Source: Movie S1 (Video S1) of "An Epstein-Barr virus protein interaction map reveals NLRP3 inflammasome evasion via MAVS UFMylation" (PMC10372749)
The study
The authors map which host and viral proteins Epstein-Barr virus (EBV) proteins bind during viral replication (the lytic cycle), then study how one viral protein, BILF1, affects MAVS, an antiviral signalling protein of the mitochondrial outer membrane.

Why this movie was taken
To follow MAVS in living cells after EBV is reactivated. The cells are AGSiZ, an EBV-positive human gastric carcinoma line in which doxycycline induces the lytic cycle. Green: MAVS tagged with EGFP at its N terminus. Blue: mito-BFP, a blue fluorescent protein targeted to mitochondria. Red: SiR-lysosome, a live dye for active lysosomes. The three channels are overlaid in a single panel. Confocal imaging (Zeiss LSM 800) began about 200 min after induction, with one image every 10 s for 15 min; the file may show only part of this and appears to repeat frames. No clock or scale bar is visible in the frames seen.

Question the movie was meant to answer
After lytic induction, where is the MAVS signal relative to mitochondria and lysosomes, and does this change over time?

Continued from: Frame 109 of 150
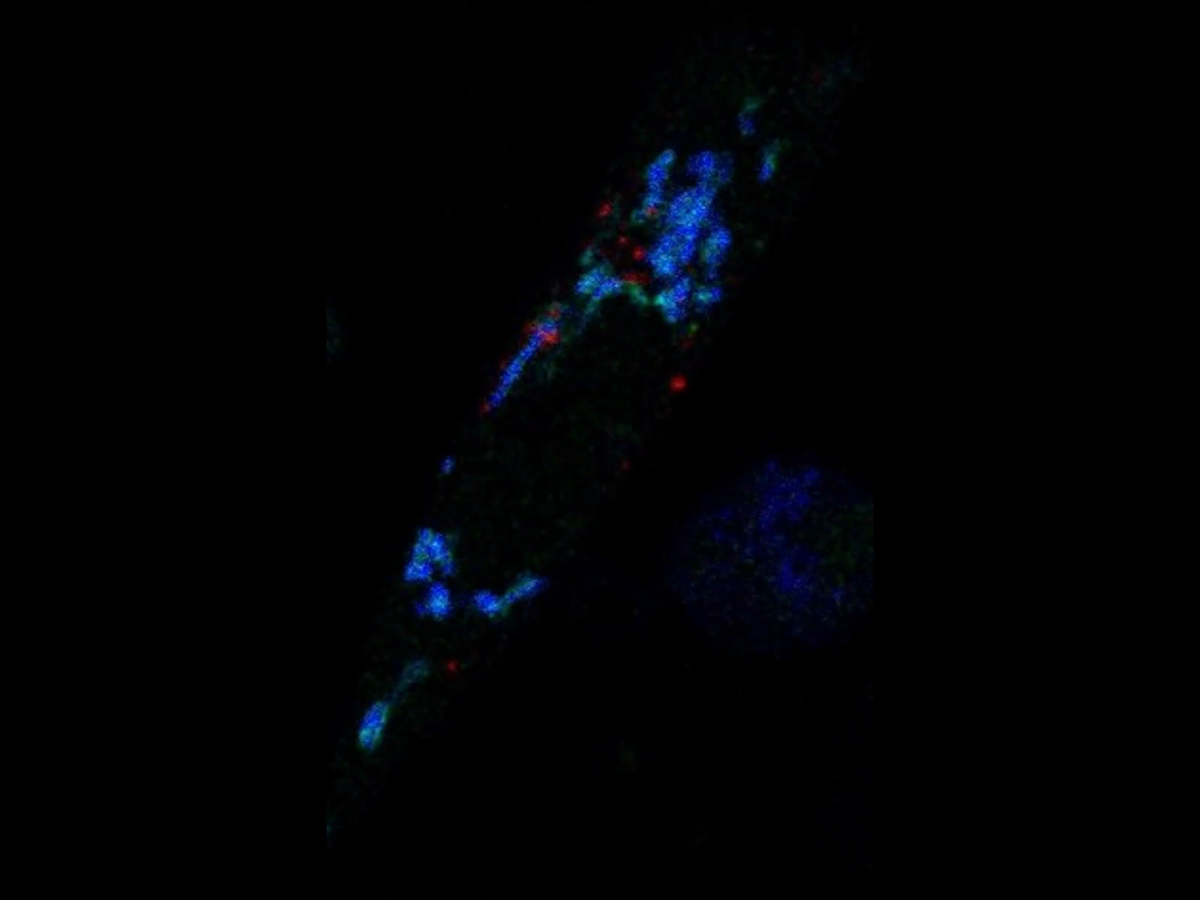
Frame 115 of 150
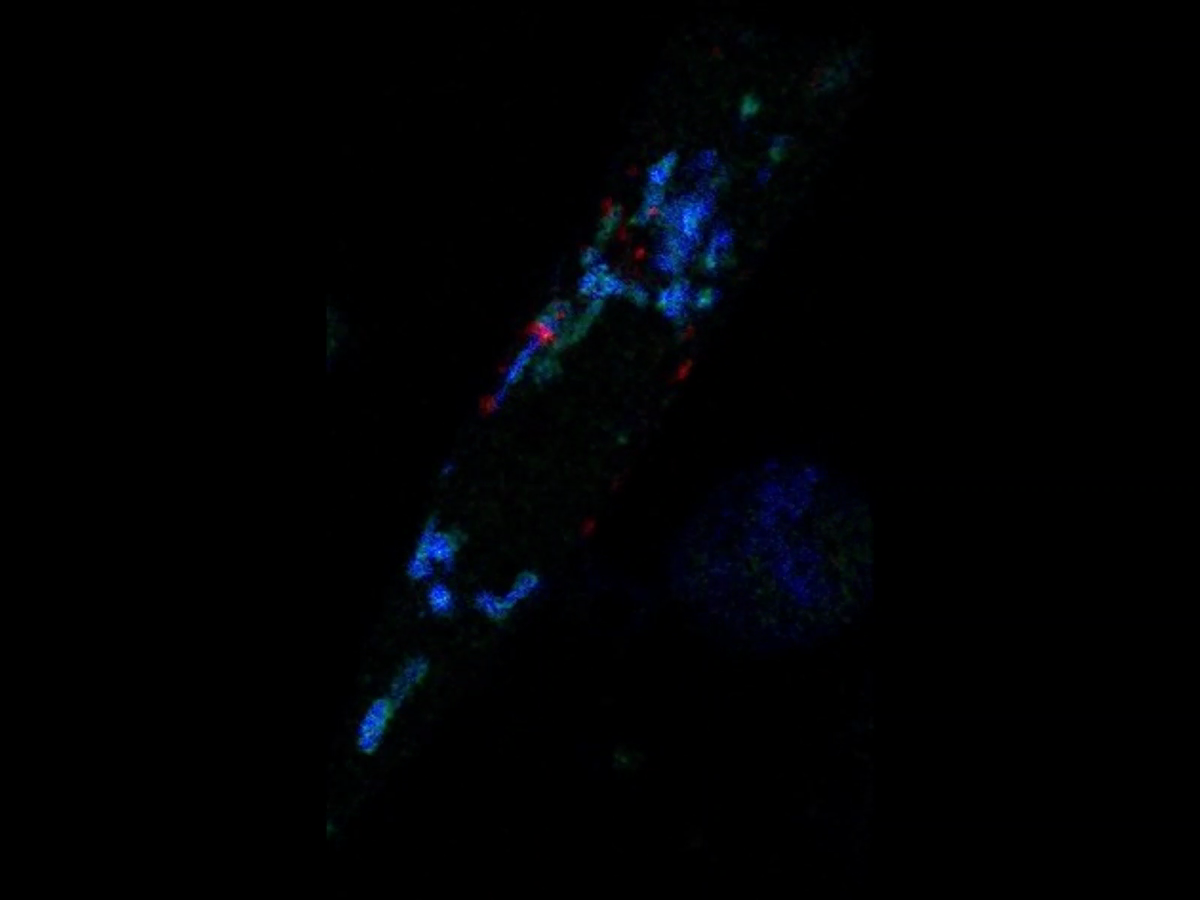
The compact MAVS spot below the large cluster has lost its EGFP where it met a lysosome: lysosomal signal is now clearer there, without MAVS. This is the sequence expected if an acidic lysosome took up the spot and quenched its EGFP, but no engulfment was seen, and the spot may simply have moved or left focus. The bright lysosome nearby has stretched toward the site.

Above the branching mass, the short MAVS-rich body is visible again with a lysosome at its tip, so its earlier fading was probably defocus. A broad MAVS-rich, mito-BFP-poor band now runs from the mass beside the presumed nucleus, while the bridge stops short of the large cluster.

Lysosomes are brighter at both ends of the marginal mitochondrion, overlapping mito-BFP at the inner end. At the far end, the two bodies' MAVS and mito-BFP signals have separated, so calling them small mitochondria was premature; motion between channel scans could contribute. The tapered process's rod and inner segment have rejoined, supporting an intermittent or out-of-focus link.

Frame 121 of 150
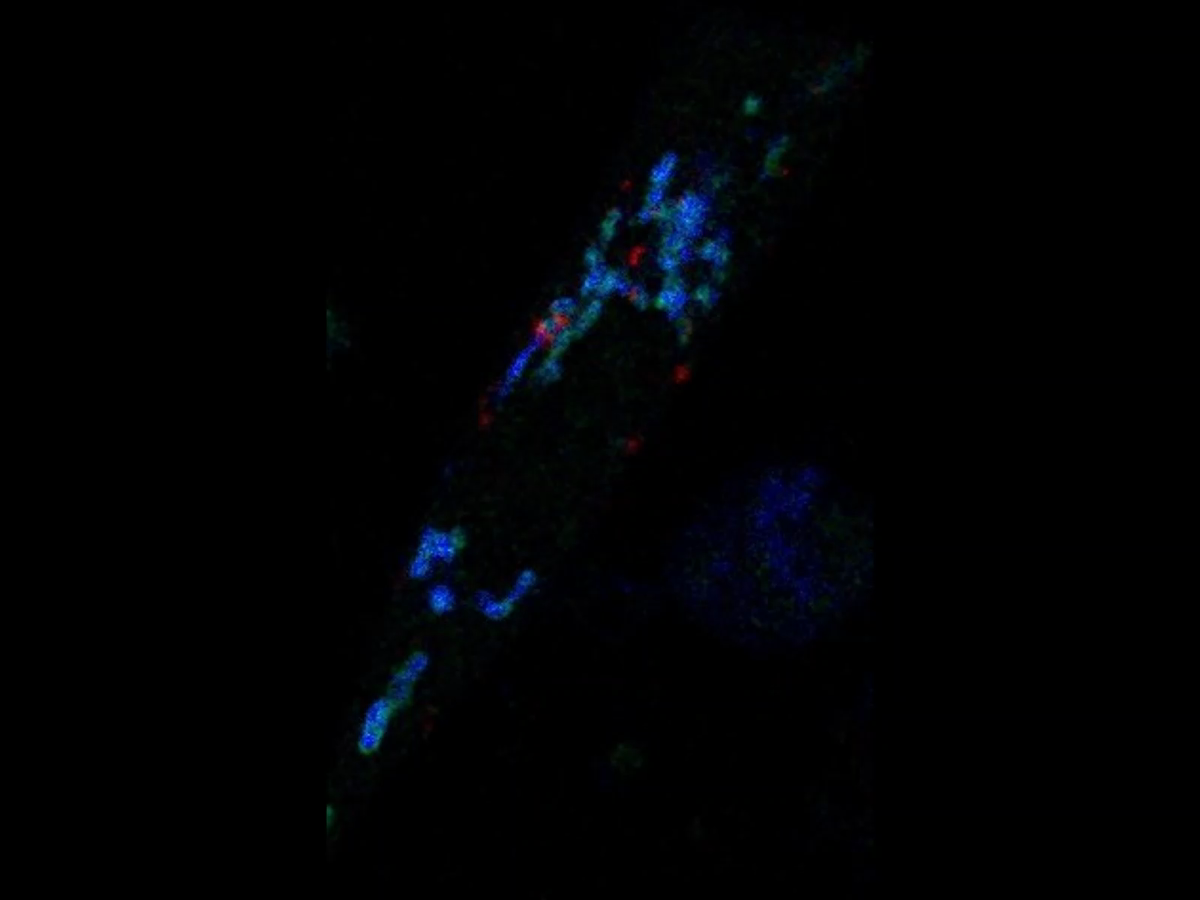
The fate of the MAVS spot that vanished at a lysosome is still open. MAVS is visible again just below the large cluster, with faint lysosomal signal mixed in, but as a short, elongated body only about half as bright as the compact spot that was there before, and the bright lysosome nearby has rounded up and stays apart. If it is the same body, the loss I described last time was movement or defocus rather than acid quenching; but this could equally be a different extension of the cluster, with the compact spot partly taken up or gone from view.

Beside the presumed nucleus, the broad MAVS band has narrowed into a beaded strand with clearer mito-BFP, so at least part of it is a matrix-containing mitochondrion. At the marginal mitochondrion, lysosomal signal has left the outer tip and spread from the inner end onto the adjoining MAVS-bearing body. This is now the closest MAVS–lysosome contact, but MAVS persists around it and uptake is not evident. At the far end, a lysosome newly touches the curved MAVS-rich body. Most MAVS remains mitochondrial.

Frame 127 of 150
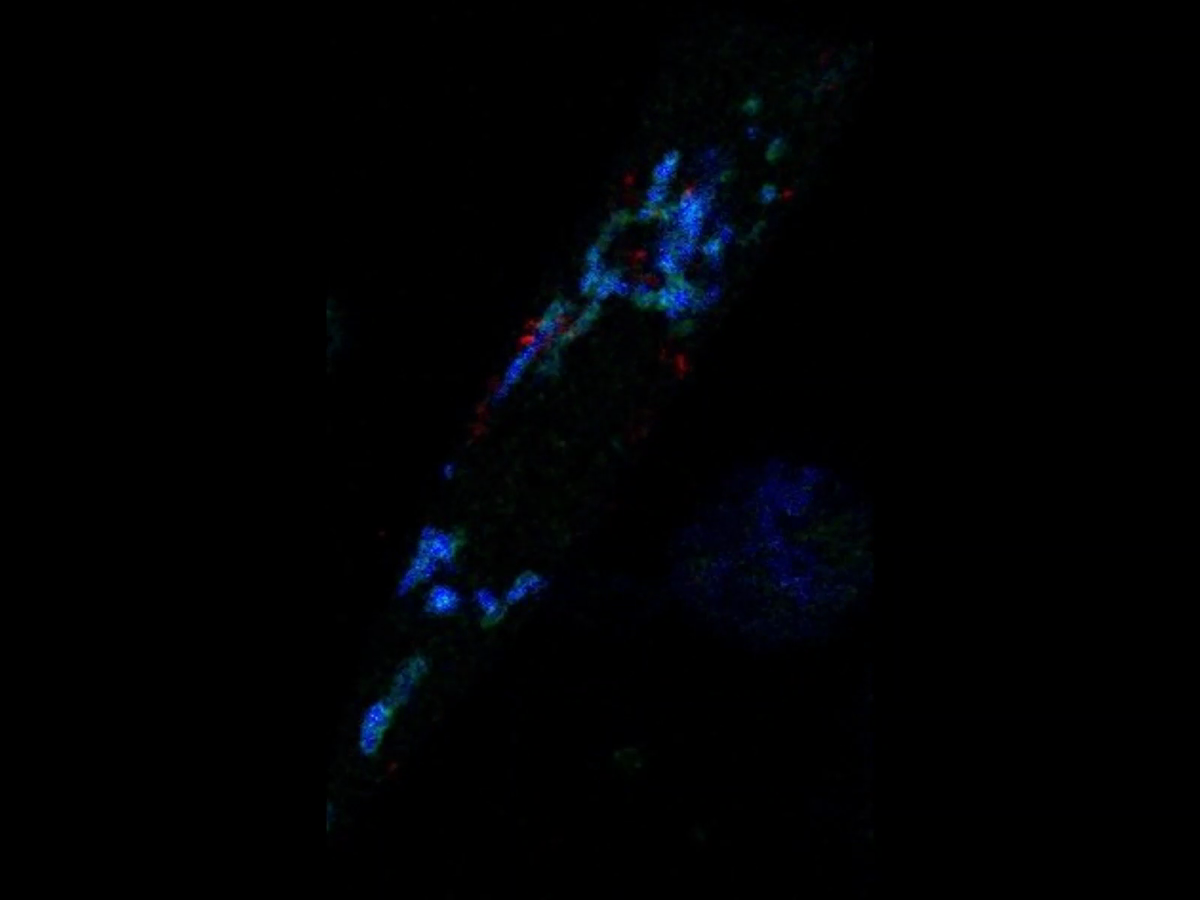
Mitochondria have linked into a near-complete ring around the lysosomes between the branching mass and the large cluster. The short MAVS-rich body above the mass now continues as an arch toward the cluster, rich in MAVS and poor in mito-BFP near its top, so it may be a thin or stretched mitochondrion. The lower bridge has also closed at its cluster end, but it now carries mito-BFP along its length while MAVS thins beside the mass, so it contains matrix. Fusion, close apposition or links entering focus would all fit.

The closest MAVS–lysosome contact has loosened again. At the marginal mitochondrion, the lysosomal patch has split into signal on either side, while mito-BFP runs unbroken into the MAVS-bearing body. Below the large cluster, the dim MAVS body has drawn closer to the cluster and lost its lysosomal signal without further loss of EGFP, favouring contact over uptake for this body.

Some mitochondria may be dividing: the curved one in the opposite cluster is now two mito-BFP pieces with MAVS near the gap. At the far end, the curved body has become compact, and a separate spot bearing both markers lies below it, near a lysosome. Neither break was seen.

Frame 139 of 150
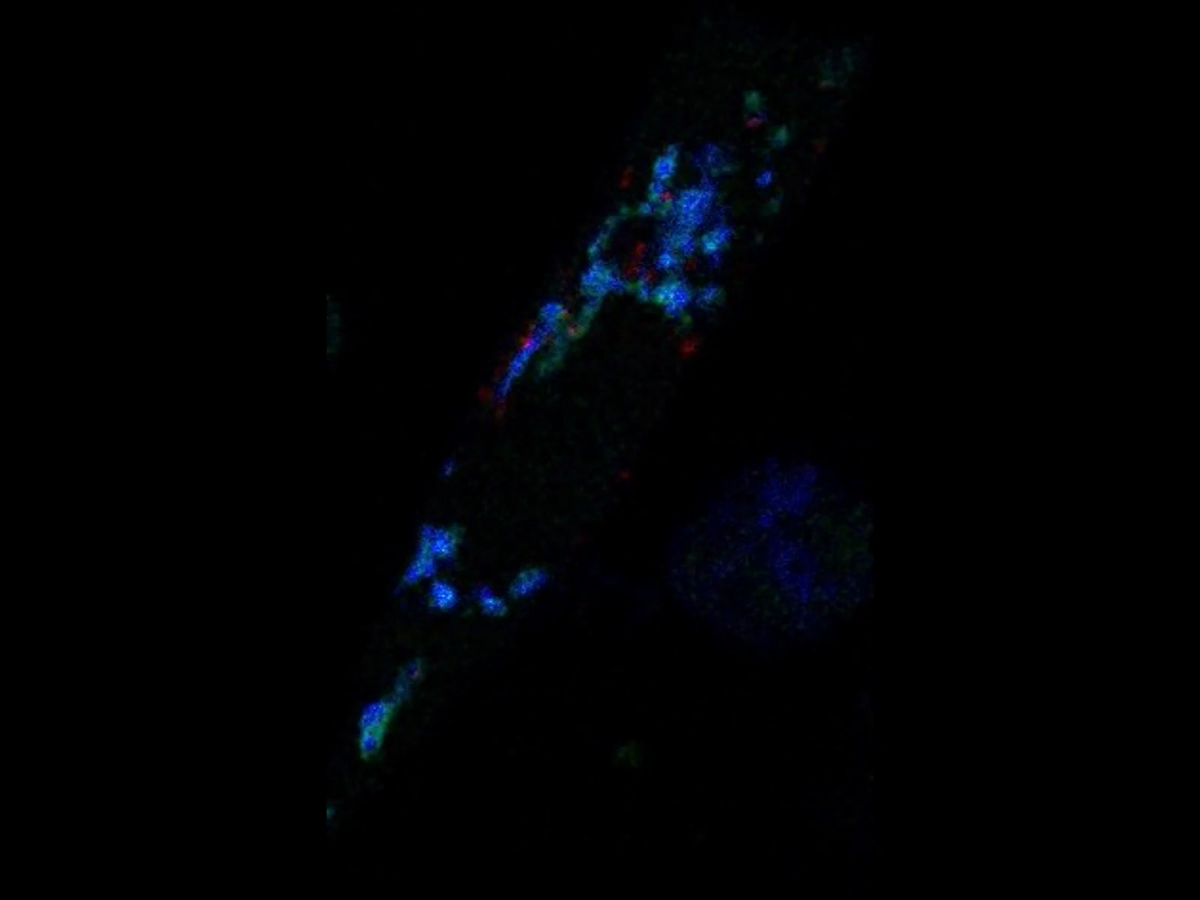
The mitochondrial ring around the lysosomes has held, so its links are more likely real connections or stable contacts than a chance focal overlap. The upper arch thinned into a smooth MAVS-lined tube joined to the elongated mitochondrion above it, then became beaded with patches of mito-BFP, so at least part of it contains matrix. A lysosome has stayed at that junction without a visible break, while those inside the ring have lengthened and mostly keep clear of MAVS.

New MAVS–lysosome contacts remain limited. Lysosomal signal brightened on the MAVS-rich strand beside the marginal mitochondrion, then dwindled to a small mixed spot with the strand intact, favouring contact over uptake. Below the large cluster, the dim MAVS body mixed briefly with lysosome signal, then stood clear and a little brighter, with the lysosome just beyond it: another contact that came apart. Another lysosome now touches the outermost MAVS body at the far end, and a faint spot lies on the inner segment in the tapered process.

In the opposite cluster, the two pieces of the curved mitochondrion stay apart with a clear gap, strengthening the case for division, though parting of touching neighbours still fits.

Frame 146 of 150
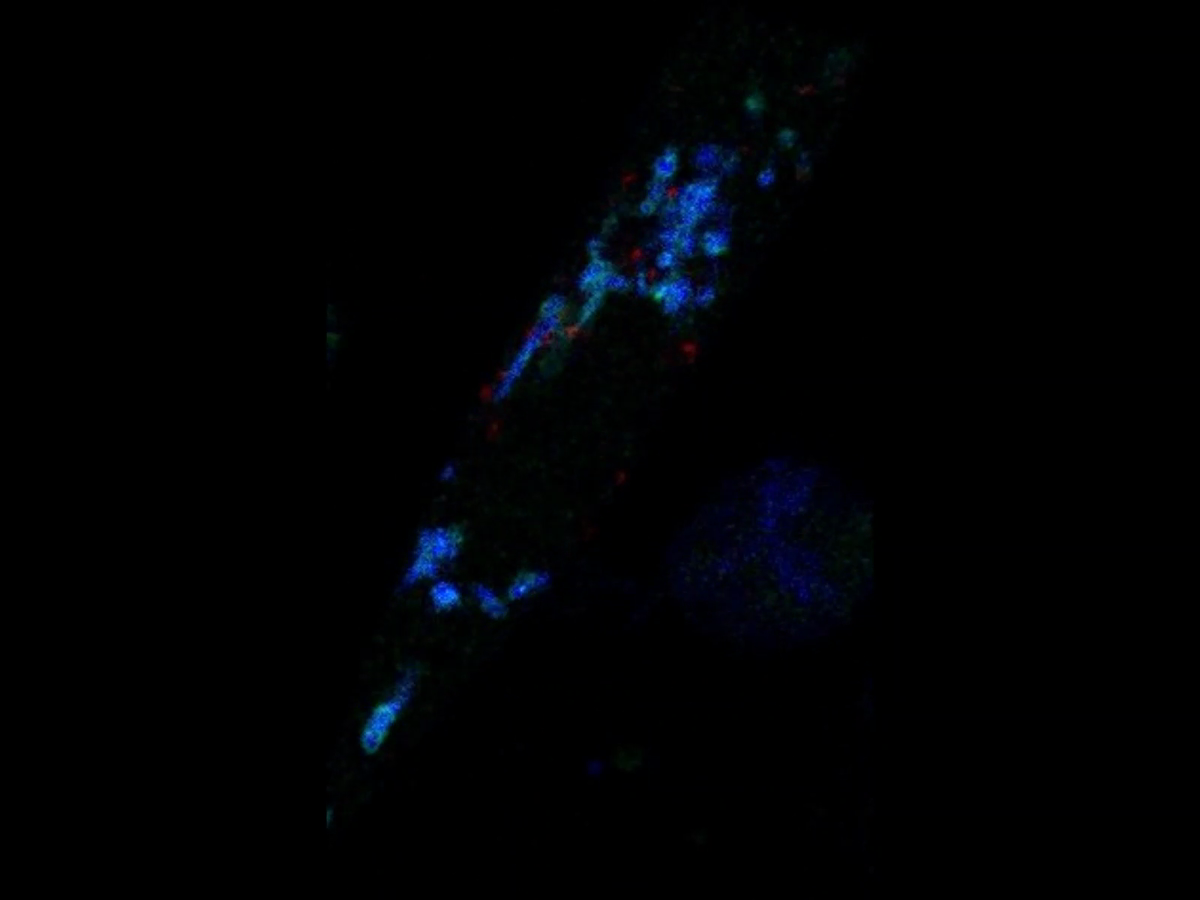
The MAVS-lined arch has lost its continuity, so the mitochondrial ring was less stable than I suggested: a faint MAVS-rich piece remains between the branching mass and the large cluster, with a gap beyond it. Fission, retraction or the thin tube leaving focus would all fit. The lysosomes inside have shortened to puncta, and the one at the upper junction remains.

The closest MAVS–lysosome contact is now at the lower end of the strand beside the marginal mitochondrion. The small mixed spot has become clearer lysosomal signal, with a fainter, rounded MAVS body just beyond it. A lysosome-marked division or local uptake is possible, but the break was not seen and defocus could dim that body. Below the large cluster, the dim MAVS body has faded almost to background, with the lysosome still separate from it, so movement out of focus is more likely than uptake. Toward the far end, the outermost body has lost its lysosome but kept its MAVS, favouring passing contact.

In the tapered process, mito-BFP has evened out within a MAVS sheath along the outer rod, supporting reversible matrix redistribution. Most MAVS remains mitochondrial.

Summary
MAVS sits in the mitochondrial outer membrane, with its signalling domain facing the cytosol, where it relays RNA-sensor signals toward interferon. The file holds 25 distinct images, each shown for six frames: about 4 min if they are successive 10 s images, more if the session was thinned. So I cite frames; events lasting one or two notes rest on one or a few images. At frame 1, MAVS largely coincides with mito-BFP at both ends of the elongated cell, and it still does at frame 146: by simple thresholding, more than 90% of its signal lies on mito-BFP in every image, against about 40% when one channel is displaced. Meanwhile, the mitochondria stretch, bead, join and part: the thread in the tapered process carries a neck from the start, gains a second dip (25–31), smooths (43) and necks again (61–67), while MAVS-lined bridges around a lysosome group form and break (103–146). Some MAVS appears in tubules, spots and short bodies with little mito-BFP; some later show mito-BFP, so they are not all matrix-free. Lysosomes lie along the cell margin throughout, touching one marginal mitochondrion from frame 49, and touch MAVS repeatedly. A probable slow focal drift before frame 49, and a focal shift there, limit claims about appearance, thinning or loss.

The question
The movie answers partly. MAVS is mainly mitochondrial throughout, with a small, changing fraction in mito-BFP-poor structures. Only a few per cent of MAVS overlaps lysosome signal. That share roughly doubles at frame 49, in the same step as the focal shift, then drifts back by the end, so it shows no steady move from mitochondria to lysosomes. The strongest overlap, on the MAVS-rich knob of the large cluster (49–61), ended with the lysosome gone and the knob bright again by 73. The best delivery candidate is the compact spot below the large cluster: it dimmed while touching lysosome signal at 109 and was gone from its site by 115. Only a dimmer, elongated MAVS body appeared there later (121–139), so uptake, movement and defocus remain open. Acid quenching of EGFP could hide delivery, and without an uninduced or BILF1-deficient comparison the movie cannot attribute these contacts to EBV or BILF1.

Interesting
1. A compact MAVS-rich, mito-BFP-poor spot persists below the large cluster from about frame 25 to 109, faint only at the focal shift. It could be a mitochondrion-derived vesicle, a thin mitochondrial fragment or a peroxisome, since MAVS also occurs on peroxisomes (PMC5850363). I am fairly confident that it is one lasting body, much less of its identity. Acid-resistant MAVS tags, TOM20, matrix and peroxisome markers, and correlative electron microscopy would distinguish them, with BILF1 knockout testing viral dependence.

2. Lysosomes repeatedly engage one MAVS-poor marginal mitochondrion, yet it stays intact (49–146), and their signal there is strongest near 67–73 and less than half that by 139–146. This could be tethering or sharing of a microtubule. I am fairly confident of repeated close association, less of true contact. Volumetric super-resolution imaging with labelled microtubules, nocodazole, and Rab7 mutants that block untethering would test it.

3. Matrix signal in the tapered process collects into swellings and evens out again within a MAVS sheath (25–43, 61–73, 146). This suggests reversible pearling, which calcium entry can trigger in other cells (PMC13627768), as can illumination of cells stained with red mitochondrial dyes (PMC11853634). I am moderately confident, given focus drift. Rapid z-stacks with calcium and membrane-potential sensors at varied light dose, with or without Drp1 inhibition and in uninduced cells, would separate it from fission, light damage and viral effects.

